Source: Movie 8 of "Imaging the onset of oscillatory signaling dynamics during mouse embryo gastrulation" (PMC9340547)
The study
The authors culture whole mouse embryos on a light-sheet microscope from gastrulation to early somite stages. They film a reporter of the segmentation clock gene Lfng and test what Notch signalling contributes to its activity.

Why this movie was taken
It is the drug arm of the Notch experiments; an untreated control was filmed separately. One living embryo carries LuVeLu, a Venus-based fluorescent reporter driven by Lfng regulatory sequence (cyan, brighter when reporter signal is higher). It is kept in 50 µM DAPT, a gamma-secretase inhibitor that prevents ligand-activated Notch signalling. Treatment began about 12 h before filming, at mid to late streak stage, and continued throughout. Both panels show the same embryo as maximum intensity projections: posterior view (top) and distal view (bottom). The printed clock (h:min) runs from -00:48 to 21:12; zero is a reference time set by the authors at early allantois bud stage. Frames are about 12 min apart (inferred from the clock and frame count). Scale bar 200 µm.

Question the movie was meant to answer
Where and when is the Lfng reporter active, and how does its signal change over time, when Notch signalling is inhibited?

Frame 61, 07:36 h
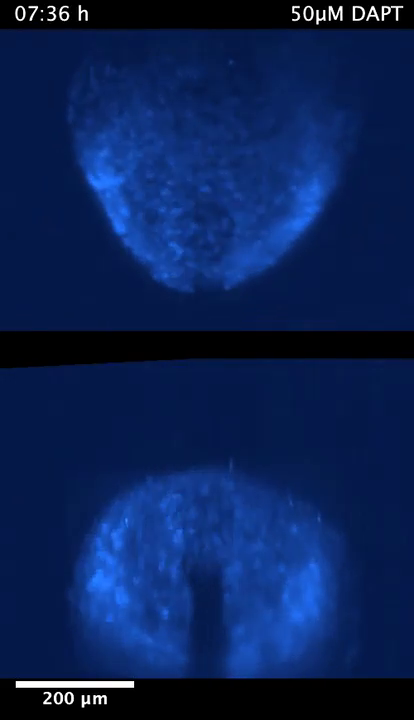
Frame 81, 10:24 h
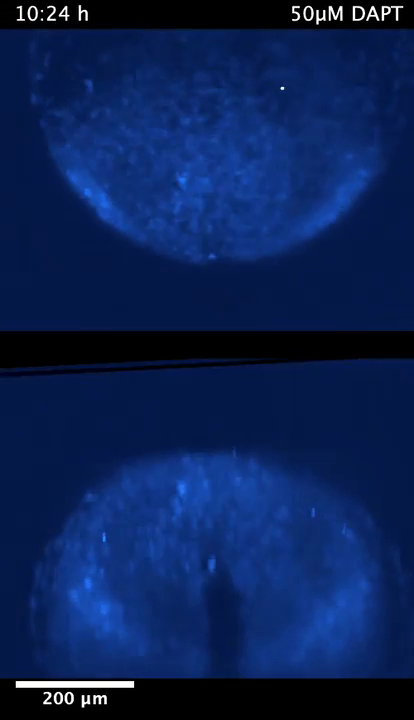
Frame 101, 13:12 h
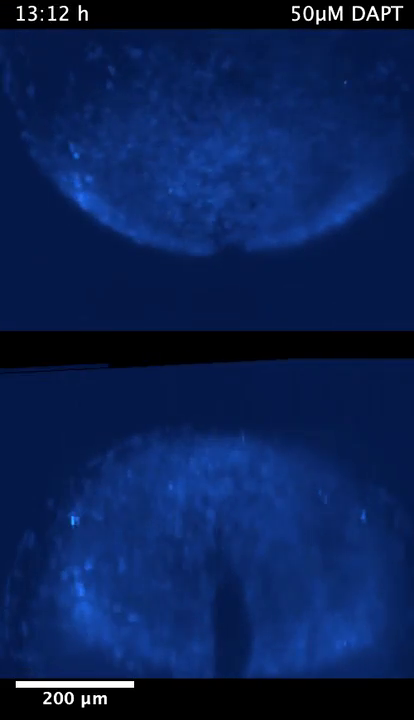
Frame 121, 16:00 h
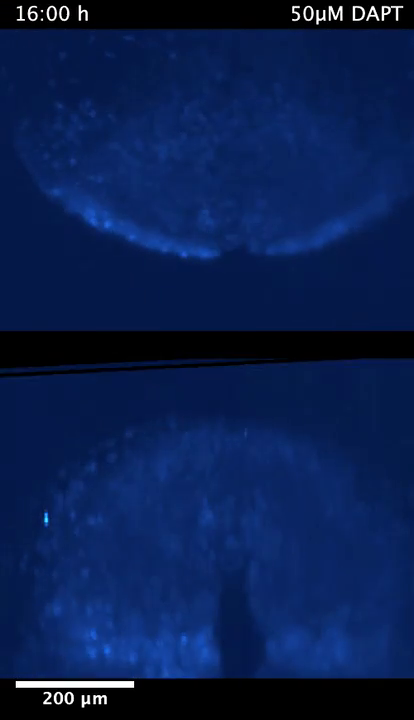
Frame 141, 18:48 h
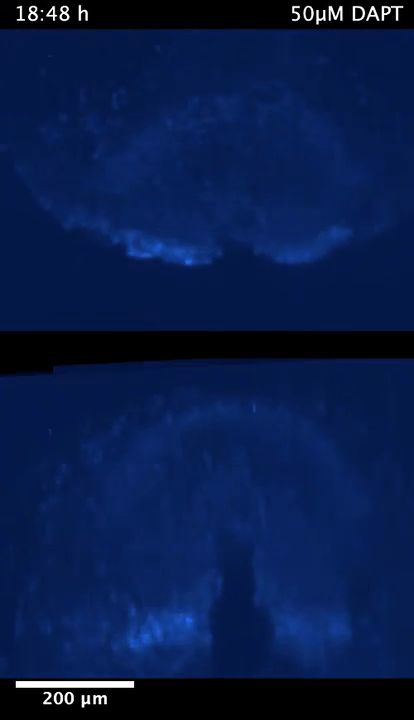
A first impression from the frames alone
Coordinated Lfng pulses recur about every 2 h under DAPT and shrink cycle by cycle. Seen: Venus is lowest near the streak at about 08:00, rises broadly by 09:12-09:48, dips by 10:24, rises again at 11:12-11:36 and falls by 13:00. Only faint ripples follow (notes: near 14:00, 16:00, 18:12, 19:48). The two clear rises involve many cells on both sides of the midline together. Established: Notch couples and synchronises neighbouring clock cells, and in zebrafish loss of coupling allows early cycles that later drift apart. Inference: cells may start in phase through a Notch-independent cue and gradually lose coherence, so the tissue average damps although single cells still cycle. Against this, the late streak tissue looks uniformly dim, with no salt-and-pepper of bright cells, so falling amplitude in each cell, bleaching or drug toxicity are serious alternatives.

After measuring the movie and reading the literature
Early clock pulses fade when Notch is blocked
In one mouse embryo with Notch signalling blocked, a segmentation-clock reporter still pulses about every 2.2 hours near the primitive streak and then fades, as the source paper already plots; this movie cannot tell whether single cells weaken or drift out of step.

Before somites form, new mouse mesoderm begins switching the clock gene Lfng on and off. This movie shows one embryo in which Notch cleavage is blocked with DAPT.

Tests that could settle the cause cannot be run here: no single-cell traces, no check of cleaved Notch, no bleaching or viability control. What follows separates the pulses, which are seen, from why they fade, which is not known.

The pulses are real. After duplicate frames are removed, the streak region of this embryo shows seven peaks from 4.8 to 18.4 h, 2.2-2.4 h apart. Two are strong, 44% and 28% above their troughs; the last two stand at 18-19%, and most late ones are shoulders on a falling trend. The late rhythm exceeds red noise in the streak; two background patches show none. Three corrections apply. Weaker peaks precede 08:00, so shrinking begins only after 9.4 h. The pulses travel, with lags of some tens of minutes. The left side pulses weakly.

One embryo per condition was compared. Control keeps cycling, the Rbpj mutant cycles and damps, and the Hes7 mutant has no significant rhythm. This fits damping after Notch loss without proving it; the late Rbpj rhythm is itself not significant.

The first reader suggested that cells drift out of step. Strong drift should leave bright and dark neighbours. Fine contrast is flat in the midline boxes and no salt-and-pepper is visible. But several measurements point the other way or blur the answer. Coarser contrast doubles in the posterior box, though the bright distal rim enters that box, and control and Hes7 embryos rise too. Fine contrast rises on the right and falls on the left. Posterior coherence drops further than in control at 12-14 h, yet control also falls later. Painted-in drift of amplitude 0.2 was detectable, but amplitude 0.1 was hardly so. I therefore disfavour strong drift, do not exclude partial drift, and lean only modestly towards amplitude loss, which resembles DAPT damping in stem-cell-derived tissue (PMC5869006). Toxicity remains possible.

The phenomenon is in the source paper: three to seven waves under DAPT, then loss of oscillation and signal, in 7 of 7 embryos. Fig. 3A-C plots a trace whose peak times match this movie, and Fig. S6 adds three kymographs. The authors also conclude that early synchrony does not need Notch and draw the zebrafish parallel. What is left as new is small: peak-by-peak numbers, and an open choice between drift and amplitude loss that tracked nuclei could decide.

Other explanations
1. Cells keep cycling but drift apart (first reader), about 25%. For: zebrafish clocks lose synchrony over 5-8 cycles without Notch (PMC4654481); posterior block coherence falls 0.80 to 0.32 by 12-14 h, lower than control at that time (0.49); the coarse-contrast rise above. Against: control coherence also falls, 0.57-0.60 to 0.33; distal small-block coherence under DAPT stays 0.44-0.56 after 10 h; no fine salt-and-pepper appears. Sensitivity is limited: painting random-phase cells of amplitude 0.2 raised fine contrast by 24-43%, only about 13-25% if cells of twice that size are painted, and amplitude 0.1 was hardly detectable. Strong drift is disfavoured; partial drift is not excluded.
2. Embryo decline, drug toxicity or phototoxicity, about 20%. For: general dimming; the paper notes phototoxic imaging effects. Against: the embryo changes shape to 21 h, the distal rim stays bright (mean 136, 129, 85), and the Rbpj mutant damps without drug.
3. Bleaching, depth or focus, about 5%. For: uncorrected, control filmed in another experiment. Against: fractional height falls too, the distal rim stays bright and control keeps its rhythm.
4. Lamp flicker or display artefact, under 1%: absent from background patches. Step changes at about 19-20 h in Movies 7 and 9 are artefacts and were excluded from the a check comparison.

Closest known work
PMC9340547 (opened; nearest): the same movie and the same fading waves. Left over: only the peak-by-peak numbers and the unresolved question of drift or amplitude loss.
PMC5869006 (opened at DAPT passages): Hes7 reporter in mouse ES-derived PSM quickly damped by DAPT, level and amplitude lower; in vitro and another reporter.
PMC4654481 (opened at passages): zebrafish clocks start in phase, lose synchrony over 5-8 cycles without Notch; mainly a model, other species.
PMC2739441 (opened at passages): later mouse embryos lose Lfng expression and cyclic expression without Notch; fixed tissue, later stage.
Riedel-Kruse 2007 and Hubaud 2017: cited in the source, not opened. Searches: checks.

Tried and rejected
Block phase coherence as a drift test: falls in control too and depends on signal-to-noise. Coarse contrast as a drift test: rises in control and Hes7, and the bright rim enters the box. Fine contrast as proof of amplitude loss: too insensitive to partial drift. Peaks after about 19 h: edge-dominated. Control and Rbpj after about 19 h: step artefacts. Lateral lags far from the midline: correlations too low.

